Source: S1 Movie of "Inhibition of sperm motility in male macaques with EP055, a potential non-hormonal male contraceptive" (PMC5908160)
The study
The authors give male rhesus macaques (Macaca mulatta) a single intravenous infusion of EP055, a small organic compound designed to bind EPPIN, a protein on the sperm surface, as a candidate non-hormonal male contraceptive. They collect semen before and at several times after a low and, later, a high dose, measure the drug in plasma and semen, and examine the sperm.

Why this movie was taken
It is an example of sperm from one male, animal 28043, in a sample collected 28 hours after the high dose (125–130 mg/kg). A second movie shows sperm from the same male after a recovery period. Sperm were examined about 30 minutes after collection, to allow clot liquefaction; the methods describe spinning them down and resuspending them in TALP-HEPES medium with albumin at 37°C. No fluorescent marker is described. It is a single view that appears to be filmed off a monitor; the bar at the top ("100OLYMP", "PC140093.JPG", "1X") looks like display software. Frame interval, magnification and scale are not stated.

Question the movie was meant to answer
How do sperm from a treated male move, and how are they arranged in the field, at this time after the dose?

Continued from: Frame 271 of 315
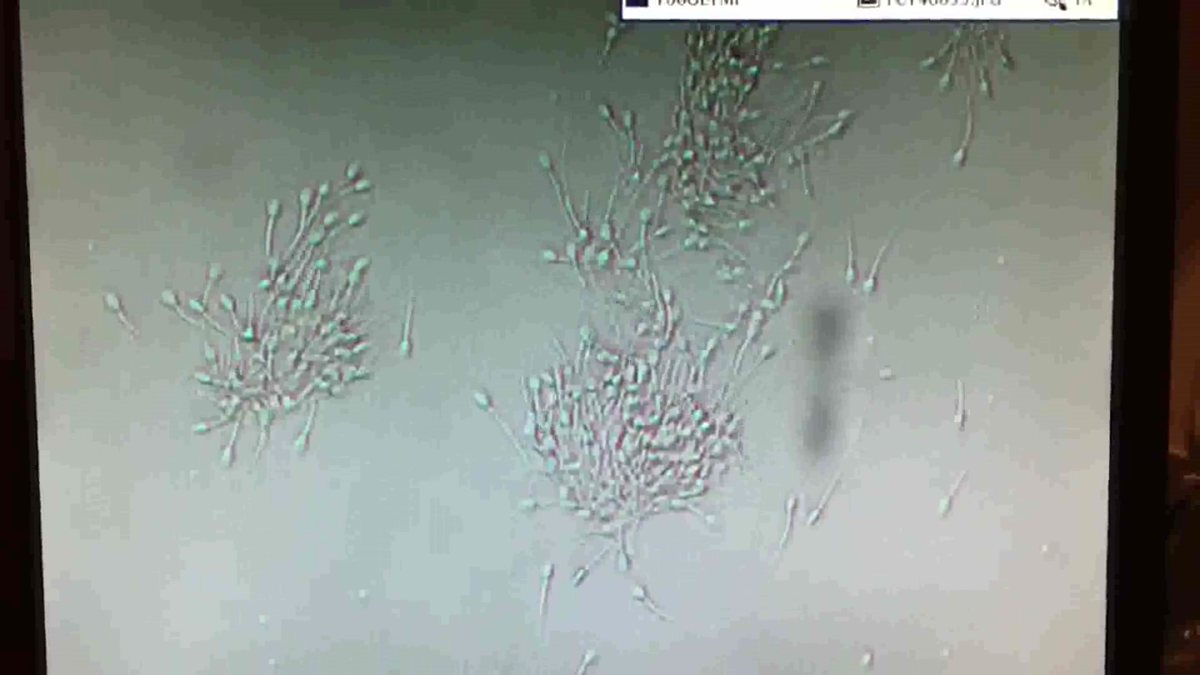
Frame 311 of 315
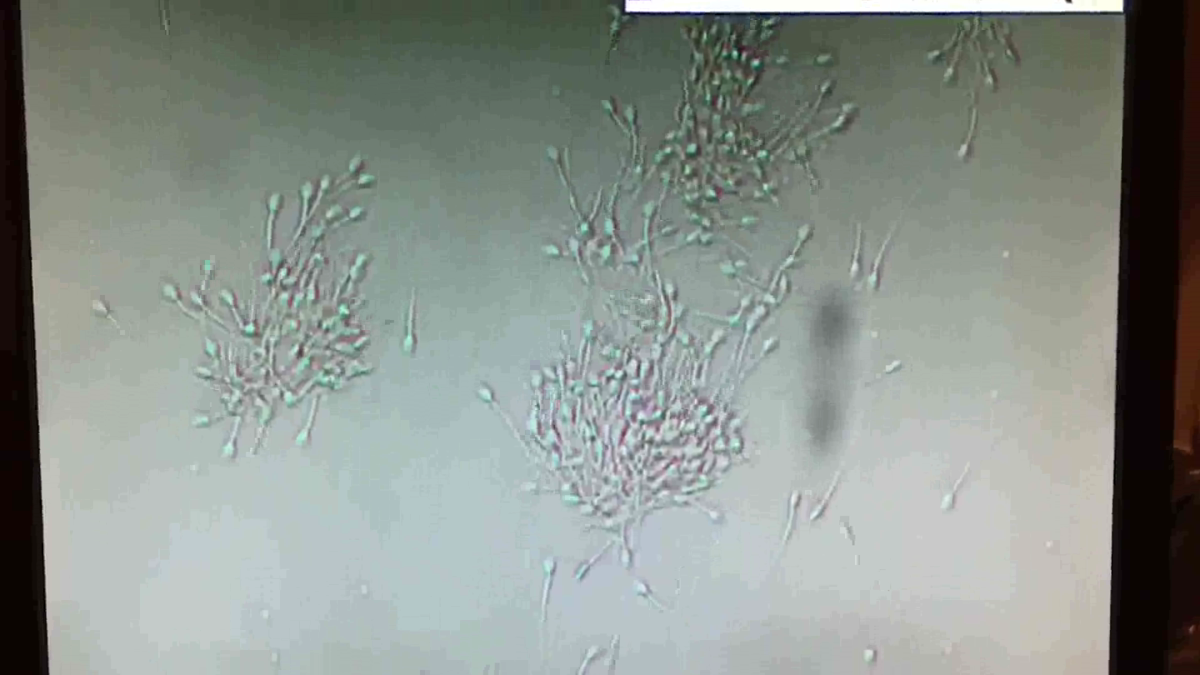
Several sperm swim progressively as the movie nears its end, and one comes away from a clump. The swimmer above the lone sperm runs down past it and out of view. Another enters at the far left and swims up past the left clump to the edge. A third climbs from below toward the lower pair. A fourth appears at the large clump's lower outer margin, slips past a marginal head and swims off downward, head leading, to the single sperm with the curved tail. It probably broke free of the clump, though it could have passed beneath. These opposing paths indicate dynein-driven beating rather than flow.

The sperm that entered the large clump's outer margin earlier still seems to be there, its tail outside and moving, so release and holding go on together.

The slow sperm stays near one spot; its head shifts by about a head length and its tail swings to a new angle, as if pivoting. It probably beats weakly or is tethered, which supports graded motility, though passive rotation remains possible.

Most clumped heads keep their places. Partial EPPIN-mediated suppression would fit, but the movie cannot assign the cause.

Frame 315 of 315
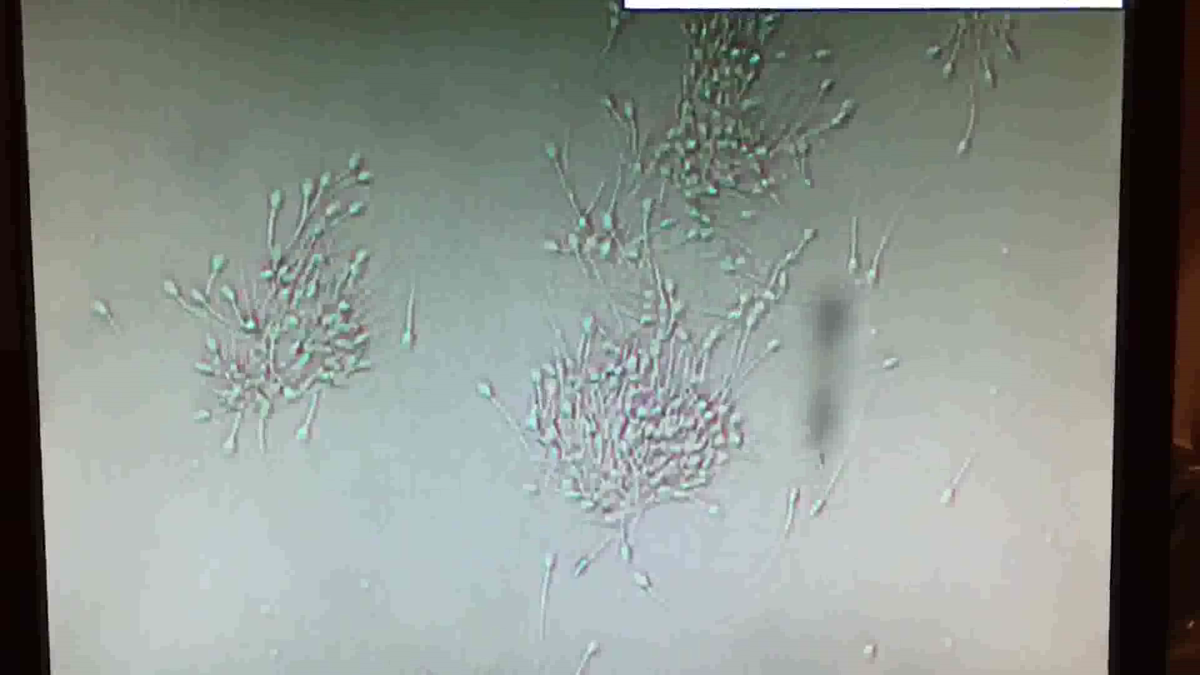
A few sperm are still active in these last frames. The one that climbed from below passes between the lower pair and appears just above them, still heading upward and leaving both idle cells in place. The sperm that came away from the large clump goes out across the lower edge, while the curved-tail sperm beside its path stays. Both probably swim by regular dynein-driven beating.

At the left clump, one upper marginal head that had been displaced by about half a head width returns to its usual place, and the tail hanging below swings nearly upright. The outlying sperm beside this clump also rocks, its tail taking new angles. These cells probably bend their flagella while attached or held near the glass, though delayed video refreshing leaves the speed uncertain and passive shifting could add to the head movements.

Most heads stay where they were. Still heads alone therefore cannot show how many flagella are idle. Partial suppression through EPPIN fits the resting cells, but death, energy loss or ordinary variation remain unexcluded without a pre-dose comparison and viability test.

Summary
Sperm swim when dynein, powered by ATP, bends the flagellum. From work on human sperm, semenogelin bound to surface EPPIN lowers internal pH and calcium and suppresses this (PMC3846889); EP055 was designed to substitute for it. Here most sperm from the treated male sit in dense clumps, or lie singly, and travel nowhere from frame 1 to 315. The lone right-hand sperm shows an unbending tail whenever resolved (83, 95, 231).

A motile minority shares the medium. Free sperm swim off by 34, and others cross the field in opposing directions in every interval up to 311, past still neighbours, at roughly one to one and a half head lengths per frame. Some swim into clumps: one lodges under the large clump by 56, swings its free tail for about 45 frames, and probably breaks loose near 103; another enters that clump near 241 and keeps its tail moving outside. Sperm also emerge from clump edges (59–66, 123, 300). A tail hanging below the left clump swings throughout. Clumped heads are therefore held, but not every clumped flagellum is idle.

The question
The movie answers this partly. At 28 hours after the high dose, most visible sperm show no progressive movement, many are in clumps, and a few swim well, so the block is incomplete. The clumps largely keep their arrangement (1, 83, 175, 231, 315) while exchanging a few cells with the medium. In the movie of the same male after recovery, sperm are scattered without dense clumps and most change place: about 15–30% of head-like features are still matched after 60 frames, against about 85–90% here from frame 31 on.

Those figures are not motile fractions: they count features, including clumped heads, in one field each. Speed in real units cannot be given, because scale and frame interval are unstated, and compression hides fine tails. The contrast fits a reversible effect of EP055, but with no pre-dose movie or viability test the stillness and clumping could also come from handling, death, ATP loss or variation between samples.

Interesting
1. Clumps catch motile sperm by the head and sometimes lose them (56–103, 241–300). Surfaces may be sticky through drug, residual clot protein or antibodies, or crowding may trap cells. I am fairly sure of the holding, unsure of the cause. In bulls, agglutinated sperm were more motile and viable than free ones (PMC7463926), so clumping need not mean dying. Compare unspun and washed samples before and after dosing, and stain for semenogelin and immunoglobulin.

2. Vigorous and motionless single sperm coexist beside each other (135, 175–191). They may differ in drug binding, viability or energy supply. I am confident of the split. Image labelled EP055 or EPPIN with a viability dye, calcium and pH indicators, and an ATP assay on sorted cells.

3. One sperm swims up to the lone cell, touches its head, then only creeps and pivots (135–311). Suppression may be graded or set in during observation, or contact may have fouled it. My confidence is low, since tethering or drift fits the late phase. High-speed imaging could measure its beat; raising pH or calcium could test whether it recovers.

